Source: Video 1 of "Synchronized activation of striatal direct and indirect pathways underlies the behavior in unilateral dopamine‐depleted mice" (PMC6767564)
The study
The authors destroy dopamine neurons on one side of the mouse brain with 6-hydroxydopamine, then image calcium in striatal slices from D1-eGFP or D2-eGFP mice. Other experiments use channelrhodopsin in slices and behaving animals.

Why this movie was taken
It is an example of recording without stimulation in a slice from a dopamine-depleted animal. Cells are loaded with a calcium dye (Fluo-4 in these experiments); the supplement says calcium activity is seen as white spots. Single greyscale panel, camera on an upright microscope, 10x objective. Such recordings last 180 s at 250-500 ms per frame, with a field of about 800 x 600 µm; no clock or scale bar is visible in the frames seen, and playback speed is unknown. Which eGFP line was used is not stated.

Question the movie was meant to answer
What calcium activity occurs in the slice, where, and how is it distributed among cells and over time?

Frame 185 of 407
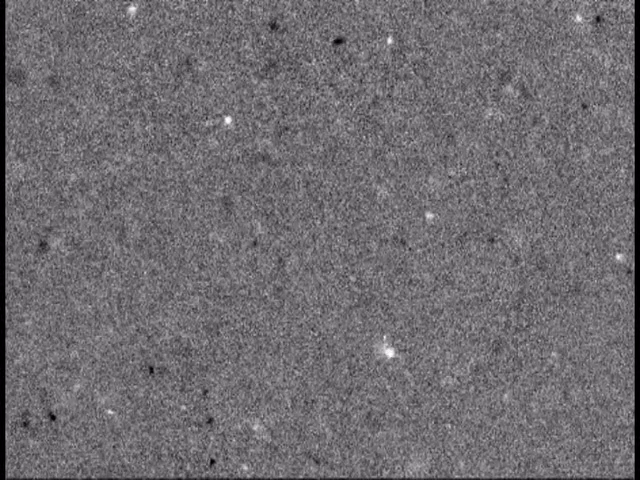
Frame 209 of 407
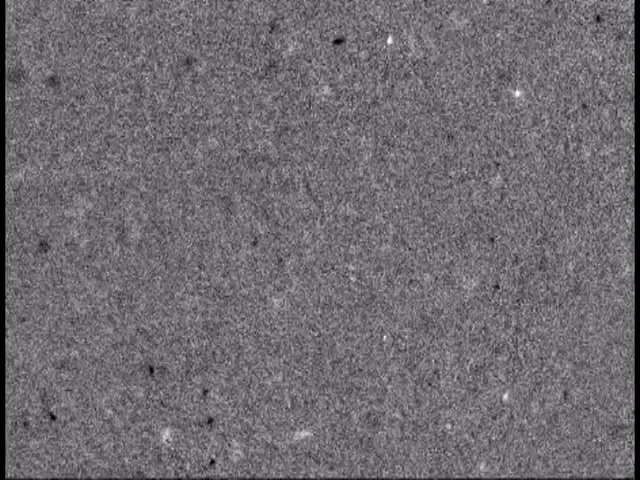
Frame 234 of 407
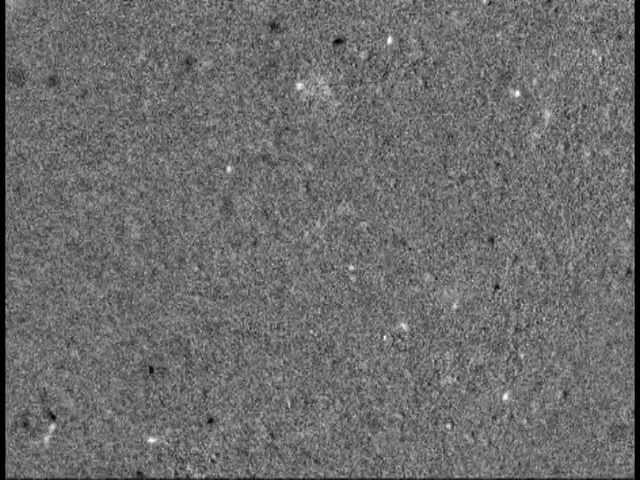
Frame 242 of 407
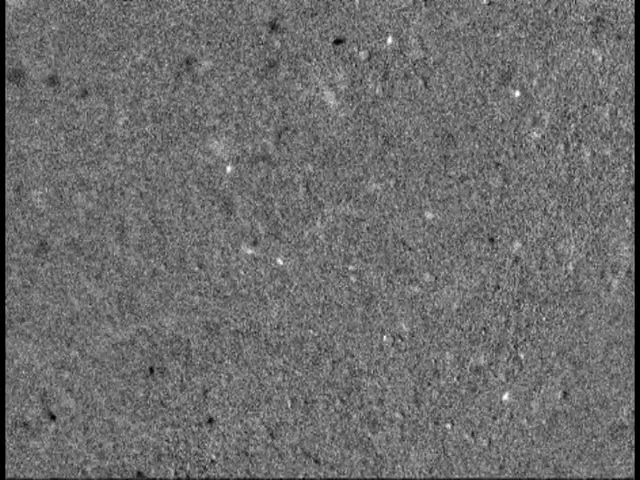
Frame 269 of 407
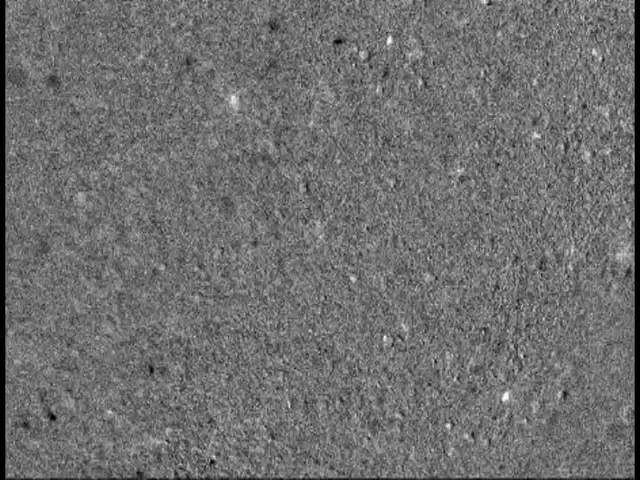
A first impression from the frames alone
The central cell's episodes change form, from a clean spot to a spot inside a granular patch that does not fully clear. At 163-171 and 222-230 the cell is a sharp isolated spot. At 259-266 a faint haze with foci appears beside it, and traces remain in most later sampled frames. By 333-340 and 377-387 the episode fills a granular cluster of several foci. The notes describe the patch but not this progression or the residue between episodes. Recurrent firing might progressively recruit nearby astrocytic processes or dendrites, or leave calcium elevated. Basis: the change of form is in the frames; recruitment is inference. Growing movement texture could account for the faint residue, but less easily for foci that brighten and fade with the episodes.

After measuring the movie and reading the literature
Repeating cell's growing halo: mostly background change
A striatal cell lights up six times, and the grainy patch that seems to grow around it is probably mostly slow background change in a baseline-subtracted movie, plus two brief diffuse flare-ups, one of them while the cell was almost silent.

The question is whether a recurrently active striatal cell draws in the tissue around it. First the limits: this is one cell in one movie, the frames are already baseline-subtracted so they cannot be registered, and no glial marker exists.

The change of look is real in the displayed frames: early episodes are a clean spot, late ones a spot among granular foci. Compared with its own neighbouring quiet frames, the cell is a compact soma with a neurite pointing up and left. The neurite has nearly the same brightness in 4 of 6 peaks, is half as bright in the third and missing in the short fourth. A focus along its line answered already in the first episode, though it is brighter in the last.

The patch outside soma and neurite does not grow step by step. Clear signal is present in 1 of 6 cell peaks (329-338) and in one further window, 358-364, with the cell almost silent; both survive changes of baseline and radius. The last episode is borderline and the fourth peak has none. In 329-338 the haze comes after the cell: foci above it peak at 335-337, the soma at 331, and the first five frames are unremarkable. A separate diffuse source, perhaps an astrocyte or neuropil, would fit; that is untested. Similar haze occurs elsewhere. That both clear windows are late, and that one nearby focus responds only from the second episode on, is what favours recruitment.

The residue between episodes is less settled than its appearance suggests. Movie contrast rises throughout, and about 200 brightening and 180 darkening foci ramp elsewhere, as slow drift would produce. A noise-derived baseline image predicts part of the rise through its horizontal gradient, well above shifted controls but explaining only 1-2%. Other measurements count against drift as the whole cause: no dipole, moderate detrended agreement (0.47, 0.41, -0.25), and a net patch rise at the 98.7th percentile. I give true sustained calcium about one chance in four.

Video 2 showed a growing surround at 1 of 27 sites, under a different indicator and stimulus. None of the paper's seven figures shows the surround of a cell; its Methods remove artefacts and slow, probably glial, transients by eye. Slow spontaneous calcium events in striatal neurons and astrocytes are published (PMC3893197). I score it low: background change, the cell's own neurite and two brief transients explain most of the look, and the recruitment reading fails 2 direct comparisons out of the 7 windows.

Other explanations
Progressive recruitment by the cell. For: the 2 clear patch windows are both late, E4b lags the cell, E5 is borderline (84.5-95.8), and focus (-8,4) goes from 0.6 to about 16-19. Against: 1 of 6 cell peaks has a clear patch, E4a has none, and 358-364 occurs without the cell. The needed test (glial indicator or mGluR5 block) cannot be run. About 0.1.
True sustained calcium rise in the patch. For: net rise at percentile 98.7; drift model explains about 2% of the local map. Against: near-linear ramps of both signs across the field; last-frame percentile falls to 94.7. About 0.25.
Chance of noise for the two transients. Against: stable under 6 baseline and radius choices (E4b over its full window). For: seven windows were looked at, and percentile 97-99 once or twice in seven is modest evidence. About 0.05.
Scatter from the bright soma. Against: similar soma brightness in E1, E2 and E4b with different haze, and haze without the cell at 358-364. About 0.03.

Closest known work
PMC3893197 (opened, passages) is the nearest: slow spontaneous calcium events in both putative neurons and astrocytes of striatal slices, mGluR5-dependent, with multicellular synchrony. Same: slow events of mixed cell type. Differs: the passages read do not concern dopamine lesion or a surround that grows around one cell. Left as new: only the unproven progression around a single cell.
PMC6767564 (source, opened in passages): slow glial transients acknowledged and removed.
Abstracts only, not opened: PMC5823956 (neuropil and out-of-focus contamination), PMC7318612 (z-motion artefacts), PMC8216559 (review of local astrocyte calcium events).

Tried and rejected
Drift dipole by autocorrelation: none found (minimum -0.01). Drift model from noise-derived baseline: above shifted controls but explains 1-2%. Raw correlation of foci with surround: weak evidence, both near-linear. First patch mask included the neurite and overstated the patch (a check against 12). My earlier statement that E5 has the same patch-to-neurite ratio as E2 is withdrawn: E2 turns from 2.5 to -1.0 with the choice of baseline and radius. My statement that the neurite was constant in every episode is narrowed to 4 of 6. Registration not possible on this movie. Soma-to-ring ratios dropped because of clipping. Frame noise is partly correlated (-0.29 rather than -0.5). Searches for striatal neuron-to-astrocyte signalling gave no direct openly available match.

